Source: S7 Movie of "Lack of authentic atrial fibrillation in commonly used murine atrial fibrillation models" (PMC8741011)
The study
The authors profile several mouse models used for atrial fibrillation, with ECG, atrial electrograms, histology and optical mapping, and ask how well each represents the human arrhythmia.

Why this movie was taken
It shows atria from a mouse with cardiac-specific deletion of the kinase LKB1 (LKB1 flox/flox, αMHC-Cre), a strain reported by others to develop spontaneous atrial fibrillation. Both atria were isolated together and superfused at 37°C with the voltage-sensitive dye Di-4-ANEPPS, whose fluorescence follows membrane potential. A control preparation was filmed separately. Pacing is not mentioned for this movie. Single panel: the greyscale picture is the tissue; coloured marks over it are presumably the processed excitation signal, but the paper gives no colour key. The paper does not label structures in the frames. The printed clock runs from 246.950 to 586.850 ms, about 0.55 ms per camera frame; many movie frames are repeats. Scale bar 1 mm.

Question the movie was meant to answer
Where in the isolated atria does electrical excitation appear, when, and how far, if at all, does it travel?

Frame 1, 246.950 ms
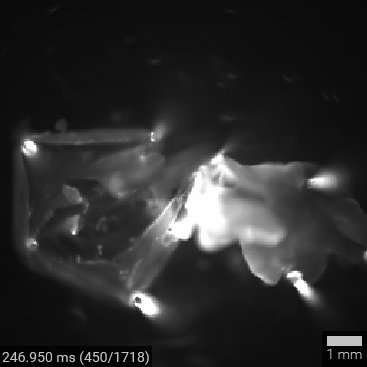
The preparation is a pair of mouse atria, pinned open and about 10 mm across: two thin-walled sheets, probably the opened atria or their appendages, join a thicker central mass. The frame alone does not tell right from left or locate the sinus node.

In healthy atria, sinus node cells depolarise spontaneously and their current spreads through gap junctions. Each neighbouring myocyte reaches threshold, opens its sodium channels and excites the next. At roughly 0.5 mm per ms, typical of mouse atrium, a wave would cross this tissue in about 20 ms. Here the myocytes lack LKB1, which activates AMPK and related kinases. Others have reported atrial fibrosis and altered ion channels and connexins in such hearts, changes that could slow or block the wave. The movie tests whether excitation still arises and spreads, or stays local.

At this moment no marked excitation appears anywhere, so the atria are probably between beats, although activity below the detection threshold, or tissue that cannot be excited, would look the same. The strong central fluorescence is not depolarisation: resting brightness mostly reflects the amount of dye and tissue thickness. If the camera is saturated there, voltage changes in that region could be missed.

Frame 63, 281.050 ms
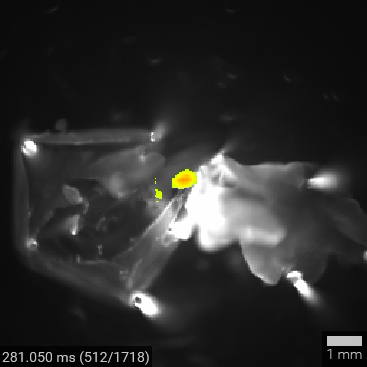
Excitation has now appeared in a small group of myocytes in the thin sheet right beside the thick central mass. The tissue was still unmarked at 278.85 ms, so these cells crossed the detection threshold within about the last 2 ms, probably as sodium channels, or calcium channels if these are nodal cells, drove their upstroke. The marked area is only about 0.7 by 0.55 mm and graded toward its middle. That would fit a focus, but without a key the gradient could mean amplitude, phase or timing.

A second, much smaller cluster is marked about 0.85 mm from the first group's centre, farther into the sheet, with roughly 0.3 mm of unmarked tissue between their edges. Both crossed threshold in the same 1.1 ms step. Current may have bridged the gap through poorly coupled or faintly stained muscle, one hidden front may have reached both, or the cluster may be independent or noise.

The source could be the sinus node, an ectopic focus, or a wave emerging from the central mass, where saturation could hide it. One frame cannot yet separate a spreading wave from local activity.

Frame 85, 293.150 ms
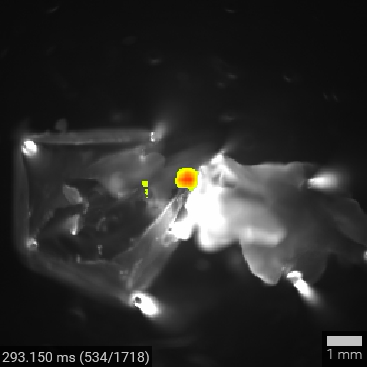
The small group of myocytes beside the central mass has depolarised and is now starting to recover, with no detectable wave leaving it. Its signal rose sharply within about 4 ms, peaked near 284 to 285 ms, stayed strong until about 287 ms, then weakened from the centre's peak. This rise and fall in one place favours reading the gradient as signal amplitude. A fast upstroke with slower decay resembles a mouse atrial action potential.

The marked patch widened from about 0.7 to 0.85 mm at the peak, mostly toward the central mass, and is back to about 0.65 mm. Its centre moved by less than 0.1 mm, so the widening is probably more cells crossing threshold around one spot. In 12 ms, conduction at 0.5 mm per ms would have covered about 6 mm, so this looks like local excitation that fails to recruit its neighbours. Poor coupling, fibrosis or too little current for the surrounding muscle could explain it, but a wave through weakly stained or saturated tissue could go undetected, and contraction could mimic a voltage change.

The satellite cluster lasted about 4 ms and shifted some 0.35 mm along the sheet before disappearing, so it was more than a single-frame flicker. Now new specks appear about 0.35 mm farther into the sheet. With no continuous path between them, neither propagation nor threshold noise can be excluded.

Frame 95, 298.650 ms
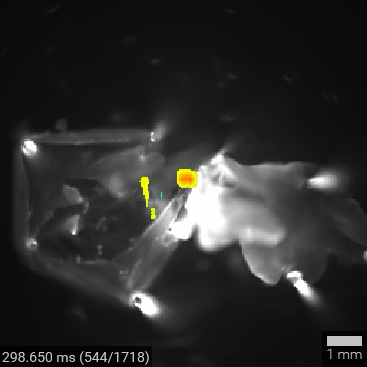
A second band of atrial muscle is now giving a sustained signal while the first group continues to recover. The band, about 1.1 mm from that group, lengthens from about 0.4 to 0.85 mm, and a separate spot appears beyond its lower end after 295 ms and enlarges. Such steady growth over several milliseconds is unlikely to be threshold noise.

If these are newly excited myocytes, activity is creeping along the strip at about 0.1 mm per ms, a fifth of the normal speed I assumed, as might happen where coupling or sodium current is weak. The muscle between the two sites stays mostly unmarked, so no wave can be traced from one to the other.

Contraction is an alternative: it typically follows the upstroke by several milliseconds, and a moving tissue fold could produce a narrow band. The tissue picture under the marks is a still, so movement cannot be checked directly. A tiny mark of a different value has appeared where the early satellite cluster had been. If it is an opposite-sign change, that spot has reversed sign, which could fit motion or the way the signal was filtered.

The first group's signal weakens and its edge shrinks inward, consistent with repolarisation by potassium currents.

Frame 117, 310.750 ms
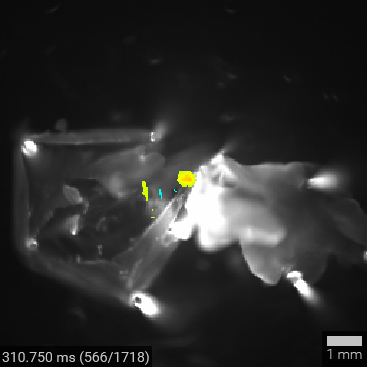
The first group of atrial myocytes is still recovering slowly, about 30 ms after its upstroke, and the excitation has gone no farther. Its central signal weakens and the marked area shrinks from about 0.6 to 0.5 mm, as expected if potassium currents are repolarising cells that never recruited their neighbours.

The second band of muscle briefly joined its lower spot into a strip of nearly 1.2 mm, peaking near 301 to 303 ms. It then faded, lower part first, to 0.55 mm and two specks. The part that appeared last disappeared first, whereas a wave with uniform action potentials would end in the order it arrived. This weakens my slow-conduction reading: the lengthening was more likely a weak signal crossing threshold in place.

The mark of different value on the old satellite spot has persisted and grown, and another appears near the first group. Lasting signals of probably opposite sign after a brief upstroke could come from contraction shifting the sheet, but also from signal filtering. The still tissue picture cannot separate these, and shorter action potentials at the band's lower end remain possible.

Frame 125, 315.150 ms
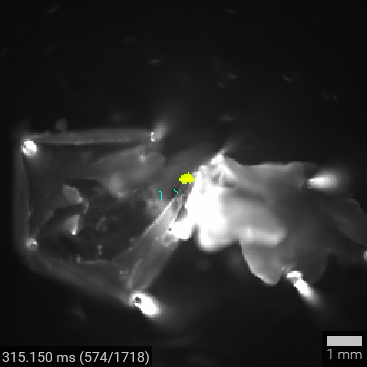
The first group of myocytes is now close to the end of its recovery, and no other muscle has been recruited. Its strong centre has faded to an almost uniform weak signal, and the marked area has shrunk from about 0.5 by 0.45 mm to 0.4 by 0.3 mm. The edges disappear first, probably because their smaller signal falls below threshold sooner, so the shrinking need not be a wave of repolarisation moving inward. At about 35 ms after the upstroke, the slow decay still fits potassium currents restoring the resting potential, possibly with some contraction mixed in.

The second band disappeared within about 2 ms, after being detectable for roughly 20 ms, with no activity beyond it. The opposite-value marks outlast it as narrow lines, one on the old satellite spot and one between the first group and a bright muscle strand. Shortening can outlast the voltage signal, so contraction at a tissue edge could produce them, but signal filtering could too.

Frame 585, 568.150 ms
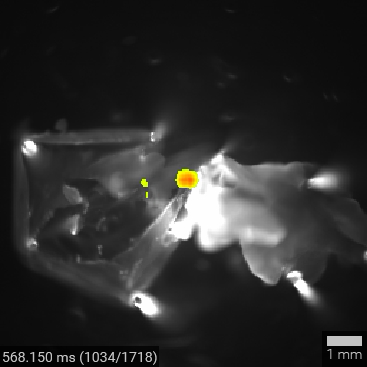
The same small group of myocytes beside the central mass has depolarised twice more, so this is a fast, recurring site of activity. After the first response its signal was gone by about 327 ms. A second upstroke crossed threshold at 416 ms, filled the same patch of about 0.85 by 0.6 mm within 6 ms and faded by 460 ms. A third began at 554 ms, peaked near 558 ms and has already weakened, leaving a patch of about 0.65 by 0.55 mm. Intervals of 136 and 137.5 ms give about 440 per minute, faster than the roughly 264 ms cycle reported in one study of isolated mouse sinoatrial preparations (PMC6698704). A fixed site and steady interval fit a pacemaker or ectopic focus better than wandering fibrillatory waves, although three beats are few.

The satellite spot was marked again at both onsets, and the second site follows each upstroke by about 12 ms, reaching 1.1 mm on the second beat. That argues further against noise, but no wave is traceable through the muscle between. A presumably opposite-sign mark also appeared on the satellite spot about 7 to 11 ms before each upstroke. Contraction caused by the coming beat cannot explain that, so filtering or hidden earlier activity must be considered.

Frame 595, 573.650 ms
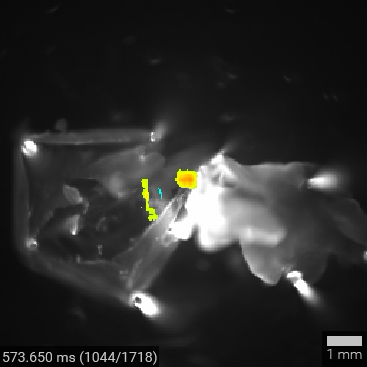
The atria are repeating the two earlier responses almost step for step, so the same fixed structures are being engaged on each beat. The first group of myocytes rebounds slightly until about 571 ms, as the second band builds, then resumes recovery: its strong centre fades and the patch shrinks a little, with no wave leaving it. The second band lengthens from two pieces spanning about 0.5 mm to one strip of nearly 1.2 mm, and a detached spot again appears at its lower end before joining it. The joined strip forms about 20 ms after the upstroke, against 21 and 16.5 ms on the first two beats, so its timing varies by a few milliseconds while the first group keeps to intervals of about 137 ms.

Such repetition argues against wandering fibrillatory waves in this recording. It does not settle what the band is: slow conduction at about 0.1 to 0.2 mm per ms along a fixed strip would repeat, but so would contraction. The strip now reaches the edge of a bright muscle strand, and a presumably opposite-sign mark grows to about 0.3 mm on the satellite spot between the two sites. Tissue movement may contribute, but such marks also preceded the upstrokes, so it is unlikely to be the whole explanation.

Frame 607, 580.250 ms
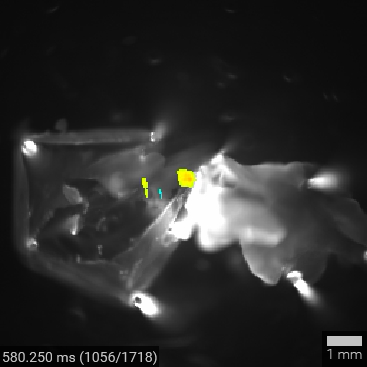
The first group of myocytes keeps repolarising in place, and the second band is now shutting down in the same order as on the two earlier beats. Beside the central mass, the strong core fades and shrinks while the patch itself narrows only from about 0.6 to 0.5 mm, a slow decay consistent with potassium currents and with no wave leaving the site.

The band spanned its full 1.2 mm until about 577 ms, although a gap had opened in its middle from about 576 ms. Its lower part, the last to appear, then shrank and vanished by 580 ms, leaving about 0.55 mm of the upper part. The detached lower spot was detectable for only around 8 ms, so it probably just crossed threshold near its peak. Last on, first off, now seen on all three beats, further weakens slow conduction along the strip, though regional differences in action potential duration remain possible.

The presumably opposite-sign mark persists almost unchanged, which contraction could explain but does not require. Most of the bright strand at the band's lower end was never marked as excited.

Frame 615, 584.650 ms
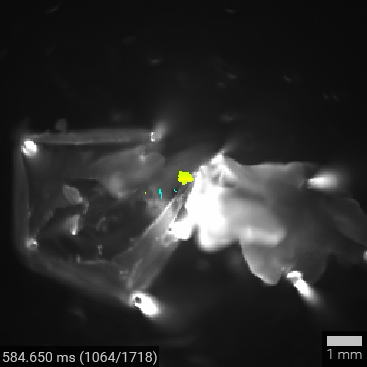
The third response is ending much as the first two did, with both groups of atrial cells fading in place. Beside the central mass, the strong core is lost and the patch shrinks from about 0.55 to 0.45 mm, as expected for myocytes in late repolarisation. The second band breaks into two pieces that both shrink, leaving only a speck within about 4 ms. Loss from the middle and both ends points to a weak signal sinking below threshold throughout, rather than a wave leaving.

A second presumably opposite-sign mark appears about 0.2 mm from the first group's edge, as it did late in the earlier beats, while the other one outlasts the band. Repeated contraction could produce such late marks, but so could signal filtering.

The first group's time courses match with a shift of about 137 ms from beat to beat, so no beat is obviously prolonged. With the recording nearly over, it shows recurring local activity at two sites without a traceable wave or fibrillatory pattern; excitation hidden in saturated or weakly stained muscle cannot be excluded.

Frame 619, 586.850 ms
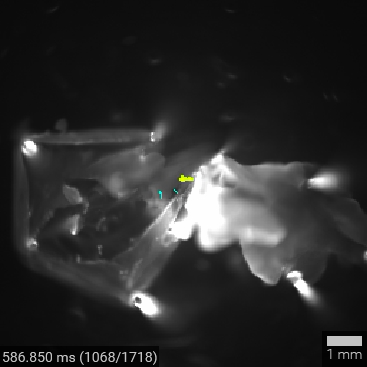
The first group of myocytes is almost back to rest, and the recording stops just before the third response is over. Within 2.2 ms its uniform weak signal narrows from about 0.4 to 0.2 mm but keeps its 0.45 mm length, leaving a thin strip beside the central mass. The last cells above threshold may have slightly longer action potentials or a larger signal, though a shifting tissue edge could also leave such a strip. The second band's final speck disappears.

Both presumably opposite-sign marks outlast the band. One now runs as a thin line near the bright strand's edge, which lingering contraction or signal filtering could explain.

The movie thus shows excitation recurring beside the central mass, then a later, ambiguous signal about 1.1 mm away, with no traceable wave between them. Three responses about 137 ms apart do not look like fibrillation, which in mouse atria typically cycles within tens of milliseconds. Poor coupling after LKB1 loss could confine excitation, but undetected conduction remains possible: in another recording of this preparation, with the right appendage paced, excitation did run along a strip into the first site.

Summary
In healthy atria, sinus node cells depolarise spontaneously, and gap junctions pass current from myocyte to myocyte; in the control preparation (S6 Movie) excitation spread from the right atrium to the far left tip in about 16 ms. In these LKB1-deficient atria, no excitation was detected at 247 ms. A group of cells beside the thick central mass crossed threshold at about 280 ms, reached 0.85 mm across by 284 ms and recovered in place, probably through potassium currents: the signal was weakening by 293 ms, weak by 315 ms and gone by about 327 ms. A tiny satellite spot was marked briefly at the onset. From about 293 ms a second strip, about 1.1 mm away, gave a weaker signal that lengthened to nearly 1.2 mm by 301–303 ms and disappeared by about 313 ms. The whole sequence repeated with upstrokes at 416 and 554 ms, about 137 ms apart. The first group was almost recovered for the third time when the movie ended at 586.85 ms. Most muscle between the sites and the opposite sheet never showed detectable excitation. Small, presumably opposite-sign signals followed each upstroke, as contraction might cause, but also preceded it, which contraction of that beat cannot explain.

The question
The movie answers this partly. Excitation appears beside the central mass at about 280, 416 and 554 ms, and stays within about 0.85 mm. A later signal appears about 1.1 mm away, some 12–13 ms after each upstroke (as at 298.65 and 573.65 ms), but no continuous wave connects the sites. Its parts appear and vanish in an order that argues against simple propagation. The late frames at 315.15 and 586.85 ms show the first group fading in place. Timing and location of detectable activity are therefore clear; true spread is not, because saturation, weak staining, thresholding and motion could hide or mimic it. Three similar, evenly spaced responses do not look like fibrillation, but the recording is too short to exclude it at other times.

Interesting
1. The first site fires every 136–137.5 ms, about 440 per minute, while the rest of the atria stays silent. It could be the sinus node or an ectopic focus. In S8 Movie, the same preparation with its right atrial appendage paced, similar activity every 128–130 ms includes this site, and the authors call it sinus node excitation. I am confident of the recurrence and moderately confident of the node. HCN4 staining and ivabradine, which blocks the pacemaker current, would help.

2. Excitation seems confined while neighbouring muscle stays silent. LKB1 loss could cause exit block through fibrosis, fewer connexins or weaker sodium current: atria lacking its target AMPK lose connexin 43 and the sodium channel Nav1.5, and conduct slowly (PMC9089788). Low signal is also plausible, because in S8 Movie a strip about 2 mm long leading into the first site does become excited, at roughly 0.2 mm per ms. My confidence is low to moderate. Microelectrodes or electrograms beyond the patch would show whether that muscle fires; connexin and collagen staining could give the cause.

3. The second site follows by roughly 12–13 ms, and its lower part appears last and disappears first on all three beats. This could be contraction, a weak signal crossing threshold, or regional differences in action potential duration. I favour the weak signal, perhaps mixed with motion; the tissue picture is a still, so movement cannot be checked. Blebbistatin with ratiometric imaging would remove most motion; raw traces would show whether an upstroke remains.

